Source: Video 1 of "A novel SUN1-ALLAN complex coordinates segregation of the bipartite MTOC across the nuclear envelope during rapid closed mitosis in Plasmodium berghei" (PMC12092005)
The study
The authors tag or delete the SUN-domain protein SUN1 and examine its part in male gamete formation. After activation, a male gametocyte copies its genome three times (1N to 8N) in about 8 min without nuclear envelope breakdown. In other eukaryotes, SUN proteins belong to the nuclear envelope.

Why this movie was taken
It is part of the basic description of where SUN1 is in living cells. The parasites carry SUN1 tagged at its own locus with GFP (green); there is no deletion or drug treatment. Blue is Hoechst, which stains DNA. The caption says only "gametocytes activated for 3–4 min"; the text cites the movie for male gametocytes. Single panel, live fluorescence imaging, apparently widefield with a 63x oil objective. Frame interval and total duration are not given, no clock is printed, and some frames appear to be repeats. Scale bar 5 µm.

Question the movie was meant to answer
Where is SUN1-GFP in relation to the DNA in an activated gametocyte, and does its distribution or shape change over time?

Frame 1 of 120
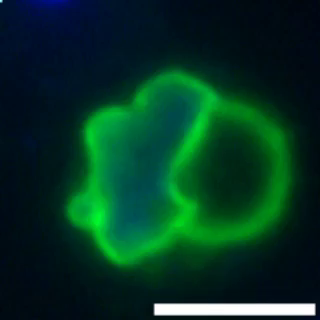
A male gametocyte of *Plasmodium berghei* normally activates in the mosquito gut and within minutes replicates its genome from 1N to 8N. Spindles form inside the closed nucleus while axonemes assemble in the cytoplasm, so the nuclear envelope must stay intact while it remodels. In other eukaryotes SUN proteins sit in the inner nuclear membrane and can link it to the cytoskeleton; SUN1-GFP here tests whether the parasite's SUN1 also marks the envelope, and whether that envelope moves.

At this point, nominally 3–4 min after activation, SUN1 lines a continuous, lobed boundary around the Hoechst-stained DNA, consistent with an unbroken nuclear envelope. The nucleus is about 6 µm long and indented; another envelope marker, GEX1, also shows lobulated nuclei in these cells, even before activation (PMC8789139). DNA does not quite fill it: a small Hoechst-poor pocket lies beside the lower loop junction. SUN1 haze over the DNA is probably out-of-focus envelope above and below it.

SUN1 also extends beyond the main DNA mass: a fainter loop, about 3.3 by 4.1 µm, joins one side and encloses almost no Hoechst signal, and a bleb of roughly 1 µm on the other holds a weak Hoechst signal. These may be envelope folds or expansions, though connected ER or another membrane is possible. Brighter spots at the junctions could be overlapping membrane or local SUN1 enrichment. Neither ploidy nor spindles can be read here.

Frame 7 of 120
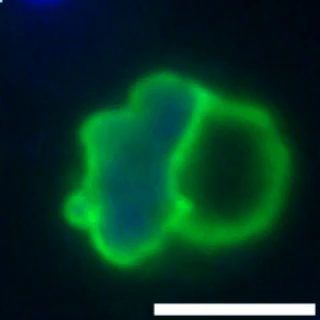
The nuclear envelope is changing shape while staying closed: SUN1 still lines an unbroken boundary around the Hoechst-stained DNA. The DNA-containing compartment has lost its angular corner beside the loop, its tapered end has rounded, and the fold facing the loop is shallower. The upper lobe has moved by roughly 0.2 µm while the part of the loop directly opposite has hardly moved, so drift of the whole cell cannot explain this, although a small focus change could contribute. The loop is changing too, with an angular shoulder forming on its upper flank.

The bleb now shows a clearer SUN1 rim around a paler centre, and that centre holds Hoechst signal about two-thirds as strong as in the nucleus, separated from it by a dimmer gap. Equally SUN1-rich membrane at the loop gives almost no Hoechst signal, so the bleb probably contains some DNA, as a small nuclear protrusion would, although blurred signal from the neighbouring nucleus may add to it.

SUN1 stays bright at the bleb base and lower junction and brightens at the upper one as the wall between them becomes more even; overlap and true enrichment both remain possible.

Such flexibility would suit a nucleus replicating its genome without envelope breakdown. Spindle or axoneme forces may be deforming it, but neither is labelled.

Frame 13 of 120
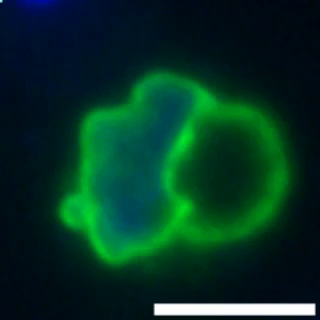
The nuclear envelope is flexing back and forth rather than settling into a smoother shape. SUN1 still traces a closed boundary around the DNA, but the fold facing the loop has deepened again, to about 0.6 µm, and the rounded end has become angular, its tip shifting sideways by about 0.3 µm. The opposite flank has lost its concavity. Different parts of the membrane moved in different directions, so this is deformation more than drift.

Beside the lower loop junction the pocket with little Hoechst, present since the start, is at its largest so far, about 0.4 µm², so the membrane does not simply follow the DNA mass. Unlabelled spindles or cytoplasmic axonemes may be pushing on it, spare membrane may be fluctuating, or the pocket may be nucleoplasm or a membrane fold that excludes DNA.

SUN1 stays bright at the lower junction and only slightly dimmer at the bleb base, while the upper junction fades and a new bright stretch appears along the wall shared with the loop. Shifting folds, overlap or focus would explain this more simply than fixed SUN1 clusters. The bleb stays attached, though its pale centre and Hoechst signal are less distinct.

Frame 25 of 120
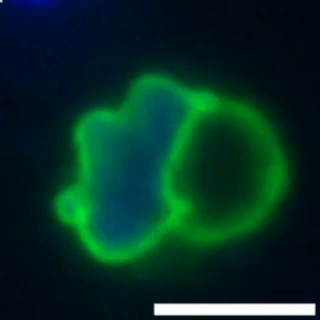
The nuclear envelope keeps flexing without opening. SUN1 remains continuous around the DNA while the angular end rounds off again, and the Hoechst-poor pocket beside the lower loop junction shrinks to about half as the DNA and membrane come back into register. The largest movement is on the flank below the bleb, which bulges out by about 0.3 µm while the flank facing the lower junction draws in by a similar amount. The opposite flank is concave again beneath a shoulder that also pushes outward. The loop's far side moves only about 0.1 µm, so the DNA-containing part is deforming more than that side of the attached compartment. The nucleus's outlined area is unchanged, near 13 µm², so this reversible bending fits a pliable envelope with spare membrane, probably pushed by unlabelled spindle or cytoskeletal forces or simply fluctuating.

SUN1 brightness has also moved: the bright stretch on the shared wall is gone, while the upper junction and bleb base have brightened again. This supports changing folds or overlap over fixed clusters. Haze over the DNA has dimmed in step with the rim, which suggests bleaching rather than a focus change. The bleb remains attached, its paler, Hoechst-containing centre distinct again.

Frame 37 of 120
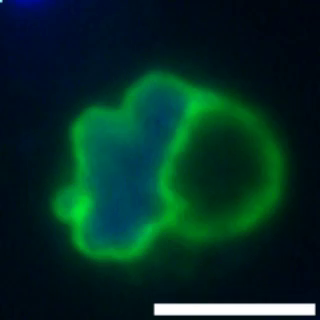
The nuclear envelope now buckles inward near its attachment to the loop, again without any visible break in SUN1. The rounded end of the DNA compartment first flattens into a broad, blunt tip. The flank between that tip and the lower loop junction then caves in by about 0.2–0.3 µm, while the corner below the bleb bulges outward by nearly 0.3 µm. The loop bends as well, its lower side drawing in by about 0.25 µm. Hoechst-stained DNA narrows alongside the new concavity, so chromatin and envelope deform together here. The whole structure also shifts by roughly 0.1 µm, too little to explain this change.

Inward bending beside outward bulging, with the nucleus's outlined area unchanged, suggests that a pliable envelope is being redistributed rather than simply swelling, probably under local cytoskeletal force, although a tilt or focus change could contribute.

The bleb stays attached, its base now the brightest SUN1 site, while the compact spot at the upper junction has spread into a wedge. Folded or overlapping membrane still explains this better than fixed clusters. The unknown frame interval prevents a speed estimate.

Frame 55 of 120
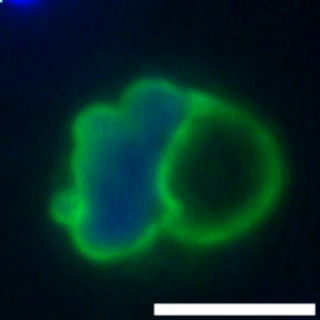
The nuclear envelope recovers from the last inward buckle and stays closed throughout. The flank between the rounded tip and the lower loop junction fills out from concave to convex, and the blunt tip becomes an asymmetric curve. The Hoechst-stained DNA broadens with it, so the chromatin-containing space follows the membrane outward. A passive rebound or a shift in internal or cytoskeletal force could do this; with no spindle or axoneme marker, the movie cannot separate them.

The wall shared with the loop now bows smoothly into the DNA compartment, and the loop, briefly more angular midway, rounds up as its lower side moves back out by about 0.3 µm; its sharper lower rim means focus contributes. It still shows almost no Hoechst.

Hoechst in the nucleus has brightened steadily, by about 45% over background since the start, while SUN1 on the rim has dimmed by about a fifth. Continuing dye uptake and GFP bleaching are likely; replication could add to the rise, but Hoechst alone cannot show that.

SUN1 at the bleb base fades, then partly recovers, while a bright spot on the shared wall comes and goes. The attached bleb and its Hoechst signal persist, but its brightness does not, again favouring changing membrane overlap or focus over fixed SUN1 clusters.

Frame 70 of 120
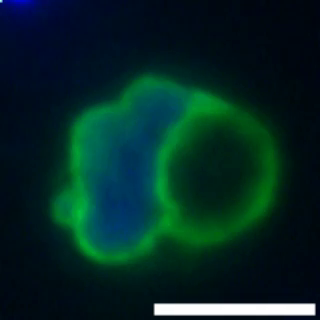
The nuclear envelope redistributes its folds again without opening, pulling in at some places while it fills out at others. The rounded tip first becomes blunter and more symmetric, its lowest point shifting about 0.2 µm toward the loop, which sharpens the notch beside the lower junction. The shared wall then bows further into the DNA compartment, making the deepest indentation seen so far, about 0.7 µm. The cleft between the shoulder and upper lobe becomes steadily shallower, and the wall at the bleb base bows inward. The Hoechst-stained DNA follows the fuller tip and narrows beside the bleb. The nucleus's outlined area stays near 13 µm², so this is local bending of slack membrane rather than uniform swelling, perhaps driven by spindle or cytoplasmic forces, though neither is visible.

The bleb rim is clear around its Hoechst-containing centre during the first change but blurs during the second, as SUN1 at the upper junction spreads into a longer wedge; a focus shift may explain part of both. The loop remains almost free of Hoechst, so SUN1 still marks membrane beyond the main DNA mass.

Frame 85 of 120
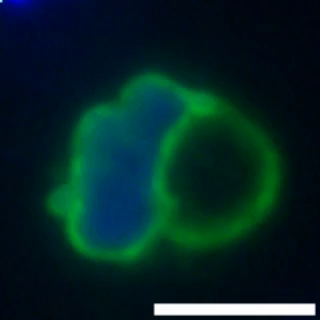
The nuclear envelope undoes its last inward bend and folds elsewhere, still with no visible break in SUN1. The wall at the bleb base straightens first, then the tip flattens, and the shared wall's indentation relaxes from about 0.7 to 0.5 µm. Last, the flank below the bleb bulges outward by about 0.2 µm and a corner forms on the side of the tip nearest the loop, while the shoulder draws in. Hoechst-stained DNA spreads into the widened end, so chromatin fills the space the membrane gives it. The cleft beside the upper lobe stays shallow. Movement in opposite directions fits redistribution of spare membrane better than steady swelling. Unlabelled microtubule forces could drive this, but so could passive fluctuation.

The loop also deforms, its upper flank flattening as the SUN1 wedge at the upper junction becomes compact. The bleb remains attached and keeps its size, but its SUN1 rim no longer stands out clearly from its centre and its Hoechst signal is weaker relative to the nucleus; focus could cause both. SUN1 is brightest first at the edge of the tip below the bleb, then just above the bleb, then at the compact upper junction, with a smaller peak at the new tip corner, again consistent with moving folds.

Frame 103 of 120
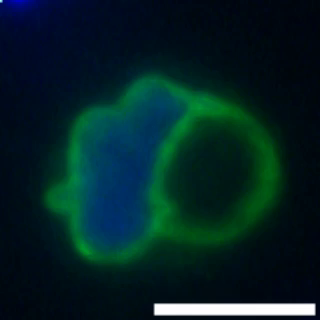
The nuclear envelope loses the corner it had just formed and moves its bulges elsewhere, with SUN1 still unbroken around the DNA. The tip rounds up first and stays rounded. The upper lobe then narrows to a peak, from about 1.8 to 1.5 µm wide, and broadens again, while the shoulder above the bleb pushes outward by about 0.2 µm and the flank below the bleb draws in slightly. Hoechst-stained DNA follows the shoulder. Opposite movements on either side of the bleb argue against simple drift or uniform swelling. They fit slack membrane reshaped by unlabelled microtubule forces or by passive fluctuation.

The shared wall straightens as its lower end shifts about 0.2 µm toward the DNA and the loop's flattened upper flank rounds out, so the two compartments probably deform as a connected unit. The loop still holds almost no Hoechst.

SUN1 brightens at the bleb base and then fades there, spreads along the loop from the upper junction, and finally peaks at the tip's edge below the bleb. At the lower junction a thickened wedge juts toward the loop. The bleb stays attached but narrows to a blunt point, and its Hoechst signal no longer forms a clearly separate spot.

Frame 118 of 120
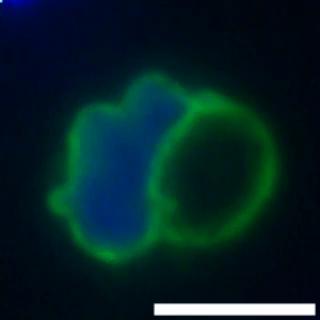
The nuclear envelope keeps refolding to the end of the movie, with SUN1 still forming an unbroken boundary around the DNA. The tip first becomes evenly rounded, then narrows to a blunt point. The shared wall then bows about 0.1 µm into the DNA compartment, while the loop becomes more oval and the cleft beside the upper lobe sharpens slightly. Hoechst-stained DNA follows the curved wall, so chromatin yields with its envelope. Unlabelled microtubules may be pushing on slack membrane, though passive fluctuation or a focus change could contribute.

SUN1 disappears from the tip edge below the bleb before brightening at the new apex, so a shifting fold or edge-on membrane is likelier than a sliding cluster. Between those two states the upper junction is the brightest site. The lower junction swells into a knob toward the loop and then dims.

The bleb shortens slightly but stays attached, and the loop remains almost free of Hoechst. Since the start, nuclear Hoechst has risen by about 60% over background and rim SUN1 has dimmed by about 40%, yet the nucleus's outlined area has stayed near 13 µm². SUN1 therefore marks a flexible nuclear boundary plus connected membrane whose identity this movie cannot settle.

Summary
A male gametocyte of *P. berghei* copies its genome inside a closed nucleus, so its envelope must accommodate replicating chromatin and nuclear spindles while axonemes assemble outside. In this cell, activated for nominally 3–4 min, SUN1 lines an unbroken, lobed boundary around the DNA throughout. The movie holds 20 distinct images, and elapsed time is unknown, so only frame numbers can order the events.

The envelope flexes reversibly by about 0.2–0.3 µm: its tip goes from angular (frames 1, 13) to rounded (55), cornered (85) and blunt-pointed (118), while the cleft and flanks deepen and fill. The outlined nuclear area stays near 13 µm², so this is reshaping rather than measurable swelling in this plane. Hoechst-stained DNA mostly follows the envelope, apart from a DNA-poor pocket beside the lower loop junction, present from frame 1, largest at frame 13 and smaller thereafter. SUN1 also outlines a loop joined to the nucleus and almost free of Hoechst, and a small bleb that holds Hoechst. Both persist; the loop becomes about a tenth larger and more oval. Spare membrane reshaped by microtubule forces, or passive fluctuation, could explain the flexing; neither spindles nor axonemes were labelled. *Plasmodium* lacks a nuclear lamina (PMC12306155), which may help its envelope bend.

Nuclear Hoechst brightens by about 60% while rim SUN1 dims by about 40%. The study's ALLAN-GFP movie shows the same opposite trends, so dye uptake and bleaching are likely. Replication may contribute but cannot be read from this, and nuclear division was not visible.

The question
The movie answers this partly. SUN1-GFP is concentrated around the DNA, as expected for the nuclear envelope; every frame shown supports this. Signal over the DNA is nearly half the rim's and keeps that ratio throughout; it is probably out-of-focus membrane, but a weaker internal pool cannot be excluded in widefield. SUN1 also extends around the Hoechst-poor loop and the bleb, so its pattern is broader than the main DNA outline. Its shape clearly changes, as frames 1, 13, 55, 85 and 118 show, and bright sites come and go along the boundary. Whether SUN1 itself redistributes is unclear, because folding and focus could produce those changes. One cell, one focal plane, and no envelope or ER marker or known frame interval leave membrane identity and speed unresolved.

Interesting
1. SUN1 surrounds a compartment of about 3.3 by 4.1 µm with almost no Hoechst. It could be a DNA-free nuclear expansion, or ER, which is continuous with the envelope (PMC12306155), or other membrane wrapped around cytoplasm or a vacuole. I am confident that it exists and stays attached, but not of its identity. Nucleoporin and ER markers, a soluble nuclear reporter and correlative electron microscopy would distinguish these.

2. The bleb keeps nearly the same size, projecting about 0.6 µm throughout, but its paler centre and separate Hoechst spot, clear at frames 7–61, are gone by frame 109. DNA may have withdrawn from a nuclear protrusion, or the bleb may have tilted out of focus beside a brightening nucleus. I am fairly sure it held Hoechst-stained material, because equally bright SUN1 membrane elsewhere does not, and unsure why the signal faded. Fast three-dimensional imaging with a second membrane marker would test this.

3. The shared wall repeatedly bends into the DNA compartment, by 0.5–0.7 µm, and its SUN1-rich junctions change shape. In these cells basal bodies are joined across the envelope to the intranuclear spindle poles (PMC8789139), so such sites might pull there, but this is a guess. Co-imaging SUN1 with tubulin, kinetochore and basal-body markers, with and without microtubule inhibitors, would test it; FRAP could separate SUN1 enrichment from folding.

